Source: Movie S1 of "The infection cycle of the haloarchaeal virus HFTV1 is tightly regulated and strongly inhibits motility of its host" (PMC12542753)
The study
The authors infect the salt-loving archaeon Haloferax gibbonsii LR2-5 with the lytic virus HFTV1, follow virus and host gene expression by RNA sequencing over the infection, and use microscopy to examine the behaviour of the cells. This species has an archaellum, the rotating motility structure of archaea, and a chemotaxis system.

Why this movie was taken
It is the control, H. gibbonsii cells under standard conditions without virus, for comparison with a movie of infected cells. Cells were grown to mid-exponential phase and filmed in one panel by time-lapse phase-contrast microscopy at 45°C; there is no fluorescent marker. Cells in such movies were tracked with TrackMate to measure velocity. The printed clock runs from 0 to 59 sec over 48 frames, so about 1.25 s apart if evenly spaced. Scale bar 20 µm. The culture time point of this movie is not stated.

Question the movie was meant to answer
What do cells do over about one minute without virus: do they change position, how, and how much does this differ between cells?

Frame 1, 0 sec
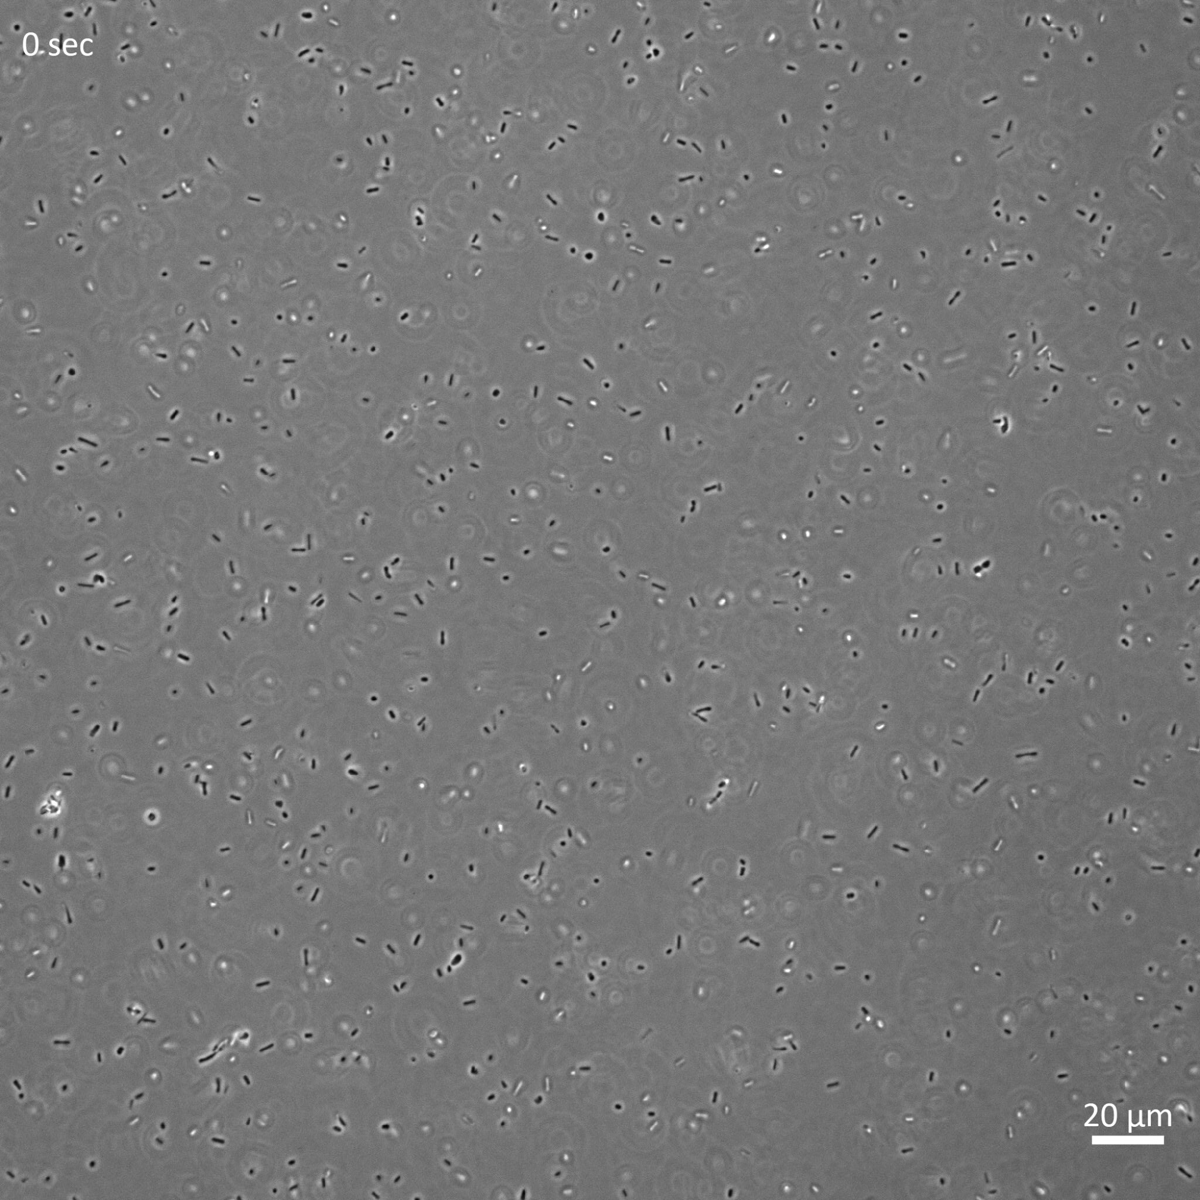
These are uninfected *Haloferax gibbonsii* cells, salt-loving archaea living free in liquid. Each swimmer is driven by archaella, rotating filaments that resemble type IV pili in build and, in other archaea, are turned by an ATP-powered motor rather than by the ion flow that drives bacterial flagella. In this strain they have been seen as a bundle at the cell pole [PMC7921747]. In related haloarchaea, rotation in one sense pushes the cell and in the other pulls it, and the chemotaxis system sets when it switches, through CheY and the adaptor CheF. A cell can therefore run, reverse and reorient. Without virus, this minute should give the baseline for swimming: what fraction of cells move, how fast and how straight.

The population now looks healthy and mostly dispersed. Most cells in focus are intact, phase-dark short rods a few micrometres long, pointing in all directions, with only a few small clumps. In this strain rods are the motile form: they make up early-exponential cultures, mix with plates by mid-exponential phase and give way to immotile plates later [PMC7921747]. A field of nearly all rods therefore suggests cells still in, or close to, their motile phase. The dark dots are probably rods seen end-on or very short cells. Bright or ringed cells lie above or below focus, so the cells occupy a depth of liquid and swimmers may leave view. Archaella are too thin to resolve here, and one still cannot tell swimmers from drifting or attached cells.

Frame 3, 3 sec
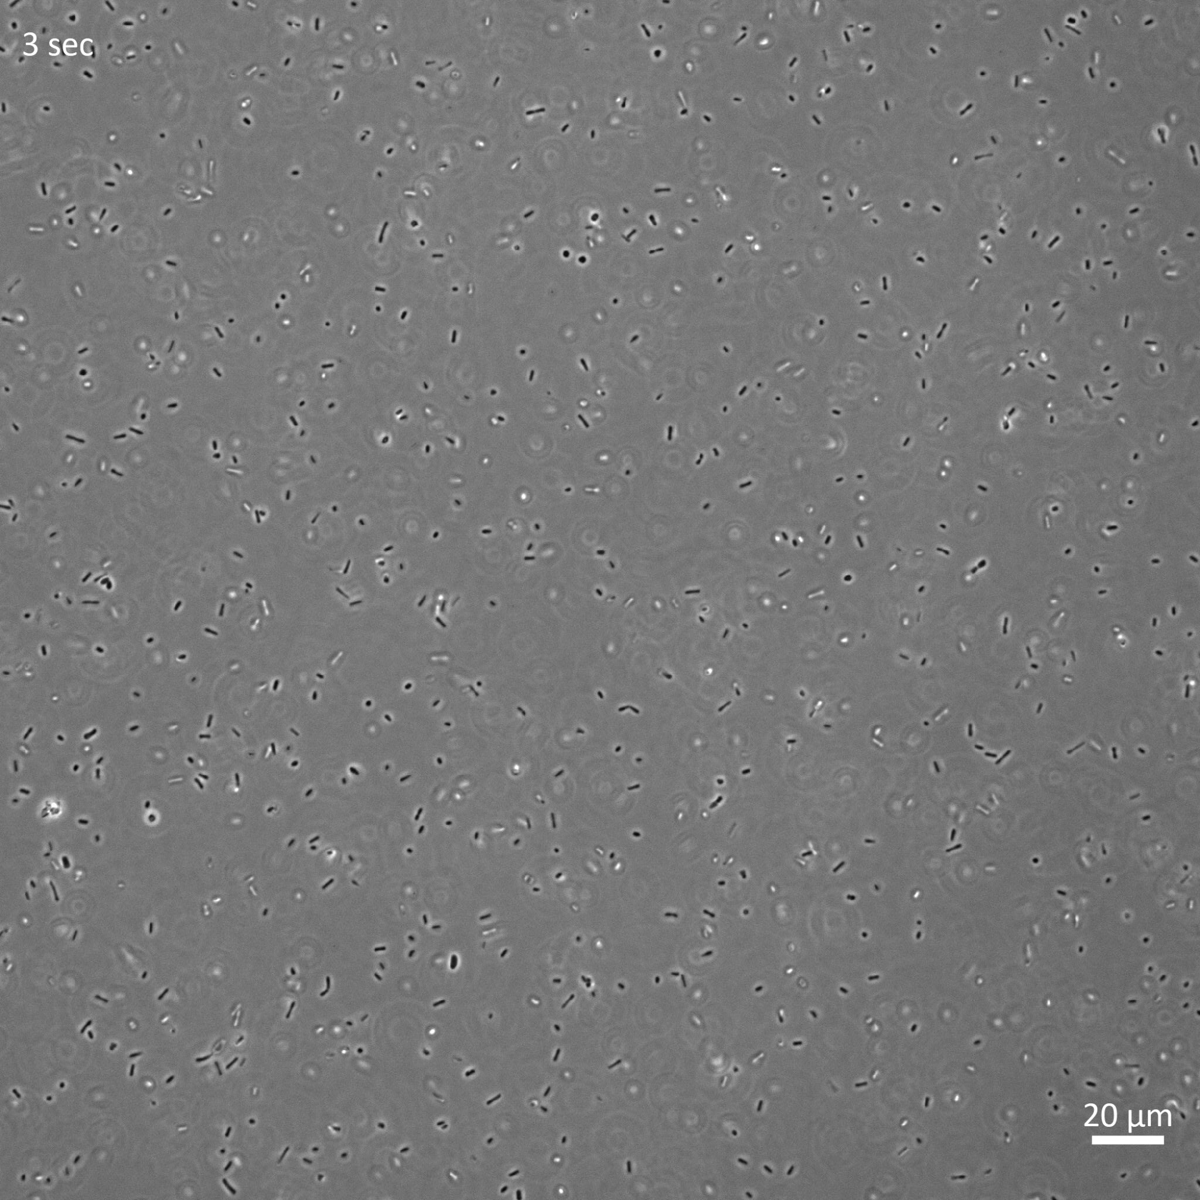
Many of these cells are swimming, at least about half of those that can be followed. In about 2.5 s, most rods have left their places, heading in different directions, and many have no clear match among their new neighbours. Brownian motion should shift a cell this size by only a micrometre or two in that time. A common flow or stage drift cannot be the main cause, because it would carry the cells one way, whereas these headings diverge; the cells and clumps that hold their positions show that the stage is steady. Rotating archaella are therefore the probable drive.

Two long rods can be followed with fair confidence. One moves about 10 µm roughly along its long axis; another goes about 14 µm while tilting and losing sharpness, so it is probably also changing depth. That gives roughly 4 to 5.5 µm/s, which is among the faster cells: the typical followed swimmer makes nearer 3 µm/s. Most other matches are ambiguous at this frame spacing.

A minority barely move, including single rods and small clumps. They may be stuck to the glass, lack a working archaellum or be paused; these frames cannot separate those options, nor show reversals.

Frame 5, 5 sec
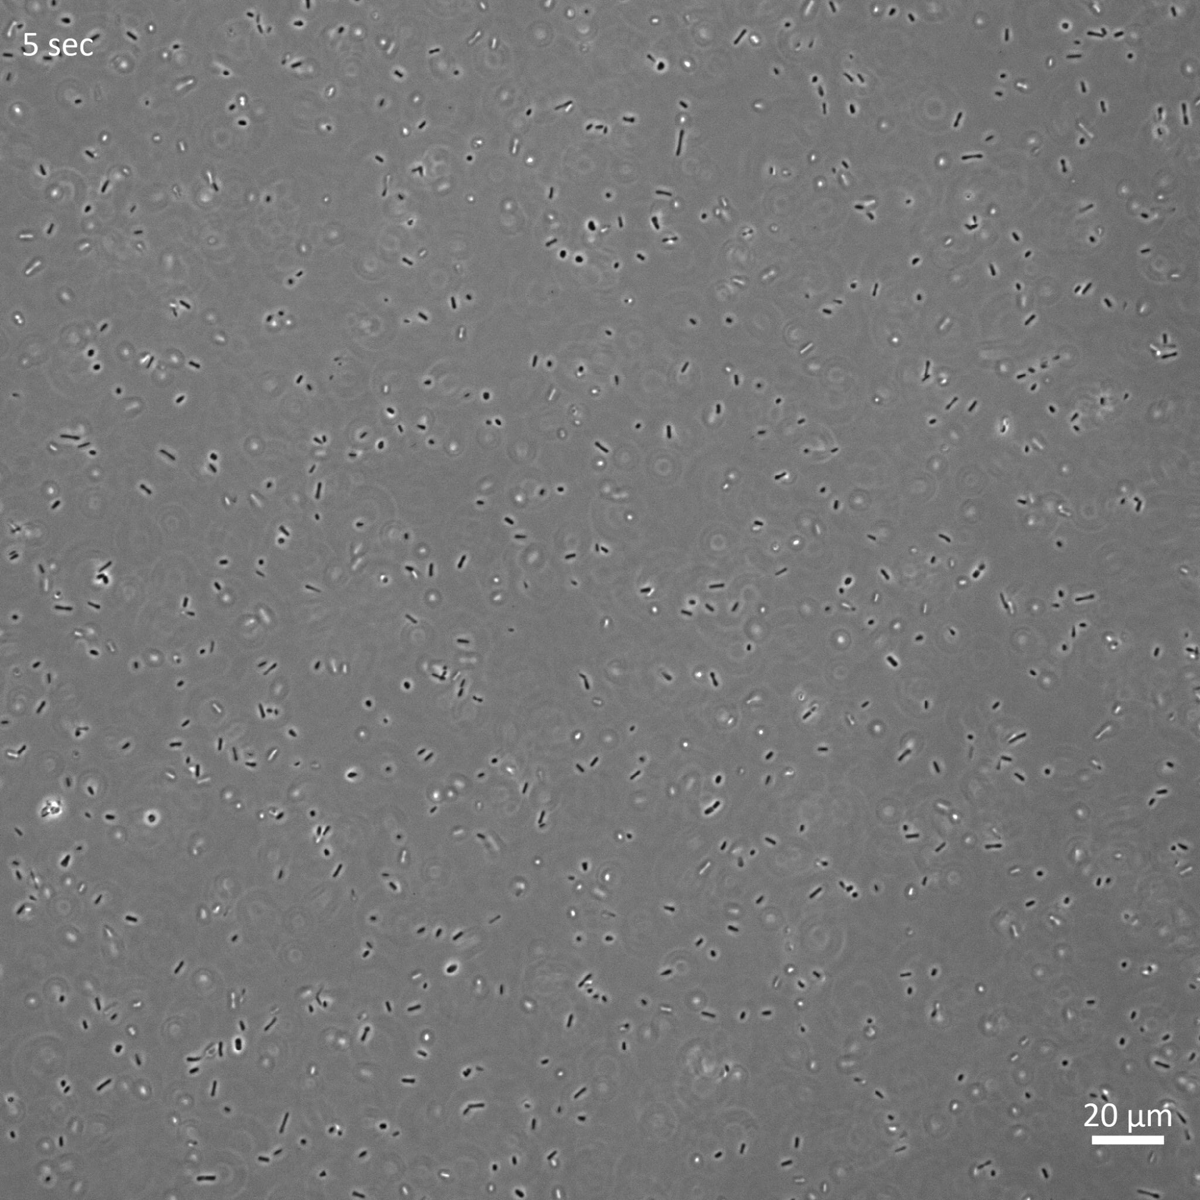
The swimmers are holding their direction, which strengthens the case for active propulsion: in three long rods I can follow, two successive steps point much the same way, whereas Brownian steps would be unrelated. One rod makes two nearly equal steps along its long axis, about 11 µm in all. Two others cover about 11 and 13 µm in roughly opposite directions, one sharpening and the other losing sharpness as they probably change depth. Speeds of 4 to 5 µm/s again fit sustained archaellar rotation, and the differing headings argue against flow.

None of the three visibly reverses, so the motor is probably keeping one rotation sense for at least 2.5 s in these cells, though a brief switch between frames would be missed. Long, straight runners are also the easiest to follow.

Some single rods still hold both position and angle, suggesting attachment. One broad oval cell instead turns markedly almost in place; it may be loosely tethered, driven by an archaellum, or simply turned by Brownian motion.

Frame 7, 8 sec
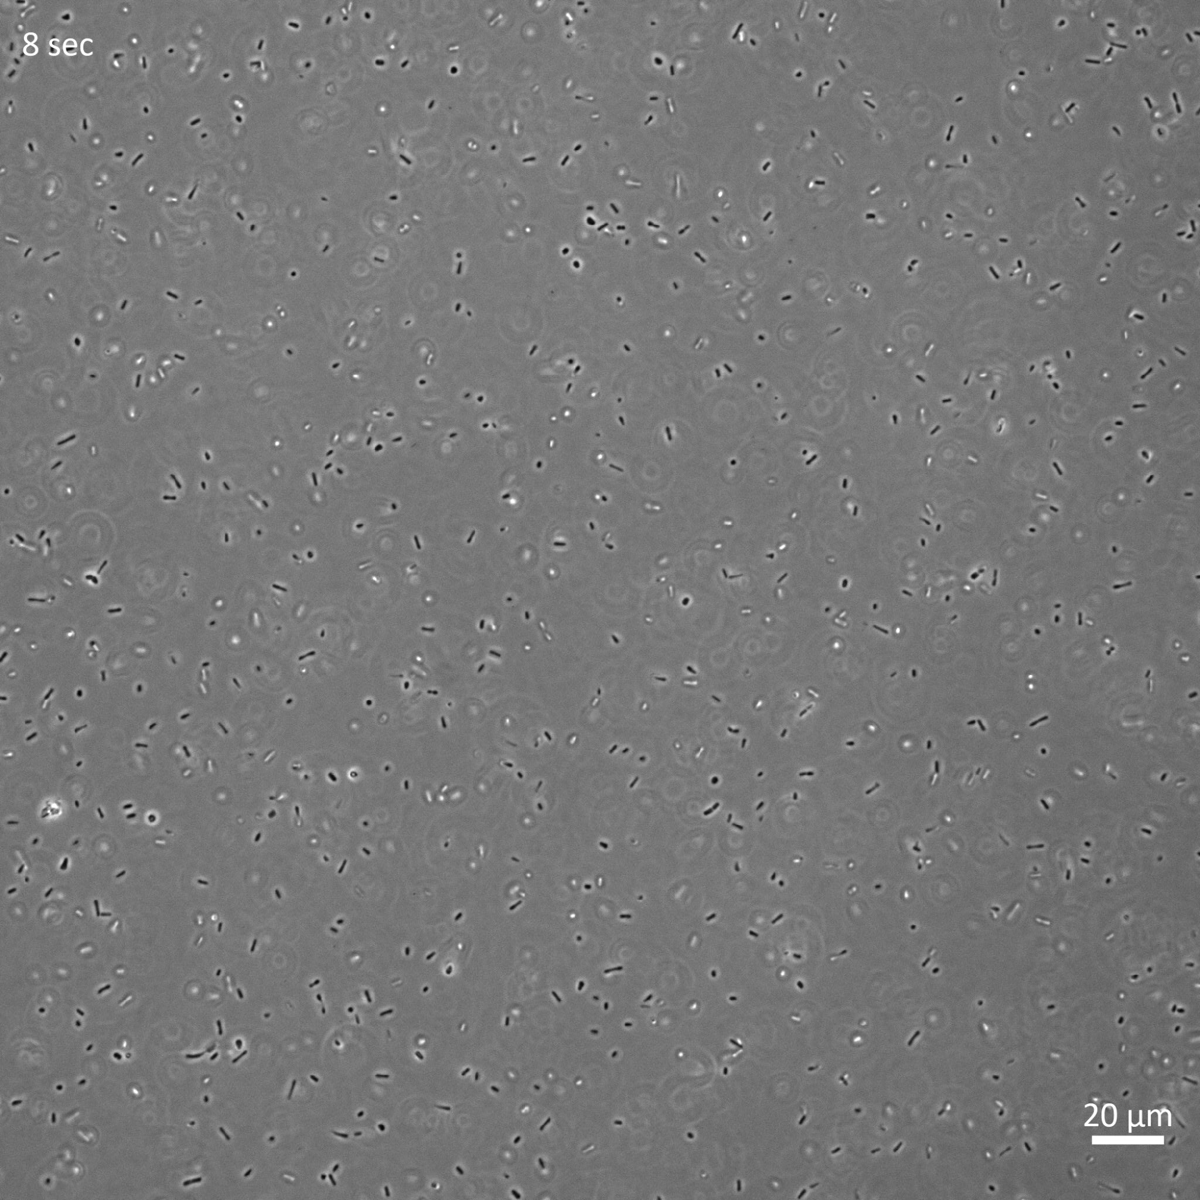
The swimmers are still running without a clear reversal, and their speeds differ. Four long rods can be followed with fair confidence, each making two steps in roughly the same direction and near its long axis. Three cover about 11 to 12 µm, near 4.5 to 5 µm/s, while the fourth covers only about 7.5 µm, or 3 µm/s. That slower run widens the earlier range; it may reflect weaker archaellar thrust, drag near the glass or movement in depth, since only motion across the focal plane is measured. One of the faster rods does lose contrast as it goes, probably leaving focus.

Cells holding still give the contrast. Several single rods keep place and nearly the same angle across this whole interval, beyond what free Brownian motion would usually allow, so attachment is likelier than a motor pause. One has a narrow waist and may be dividing, but division need not explain its immobility.

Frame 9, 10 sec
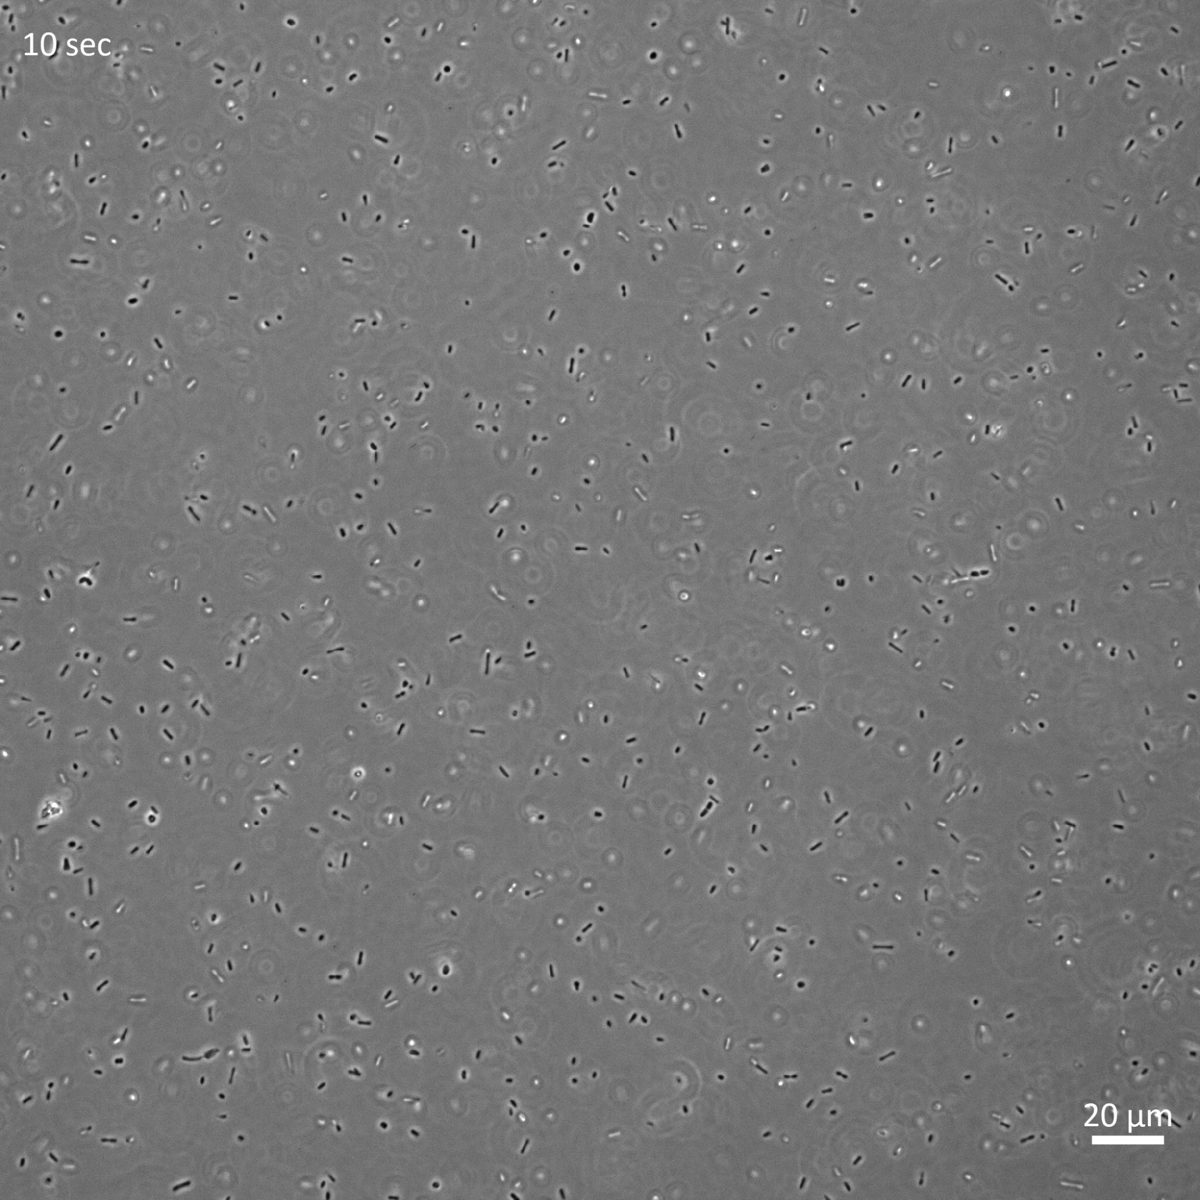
The swimmers keep running, but at a wider range of speeds than the earlier 3 to 5 µm/s suggested. Four rods give fairly confident tracks, with no clear reversal. Two cover about 8 µm each, a little over 3 µm/s, in nearly opposite directions close to their long axes, so they cannot be carried by a shared current. A third goes only about 5 µm, or 2 µm/s. The fourth, a long rod, drifts 3 to 4 µm while swinging to a steeper angle; Brownian motion could contribute to so small a step, so its motor's role is uncertain.

Slower cells may have weaker archaellar thrust, drag against the glass, or some motion in depth. Slow cells are also easier to match between frames, so these four do not set the population average.

The attached state persists: several rods stay within about a micrometre of their places with little turning, as does the large clump. A rod joined to one small clump tilts and loses contrast while the clump stays put, as a cell held at one end might.

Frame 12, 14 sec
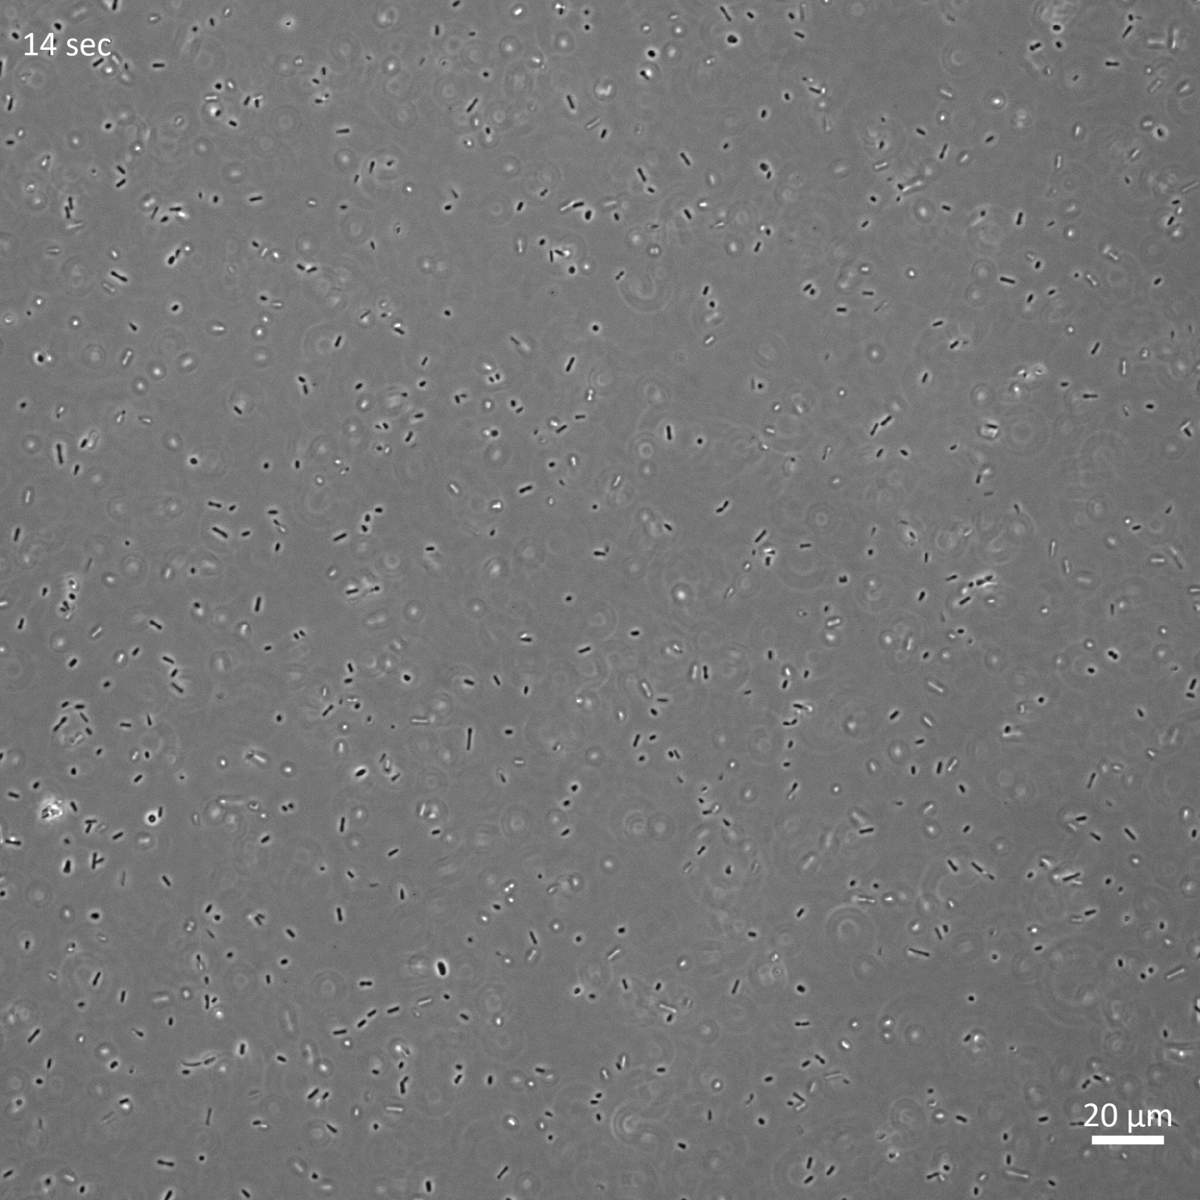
The swimmers keep one heading for longer than earlier tracks could show, and the fastest now exceeds the earlier 4 to 5 µm/s. One long rod runs about 22 µm along its long axis in about 3.75 s, near 6 µm/s, in three fairly even steps that shorten slightly. Two other rods go about 13 and 10 µm, or 3.5 and 2.5 µm/s, also near their long axes but roughly opposite to the first, so no shared current carries them. No reversal shows in any of the three, so their archaella are probably keeping one rotation sense for several seconds, though brief switches between frames would be missed. The spread in speed probably reflects differing thrust or drag, or unseen motion in depth.

The large clump and a broad oval cell hold their places. One short rod also stays put while its angle swings and returns, as a loosely tethered cell might; Brownian wobble or a working archaellum could drive that.

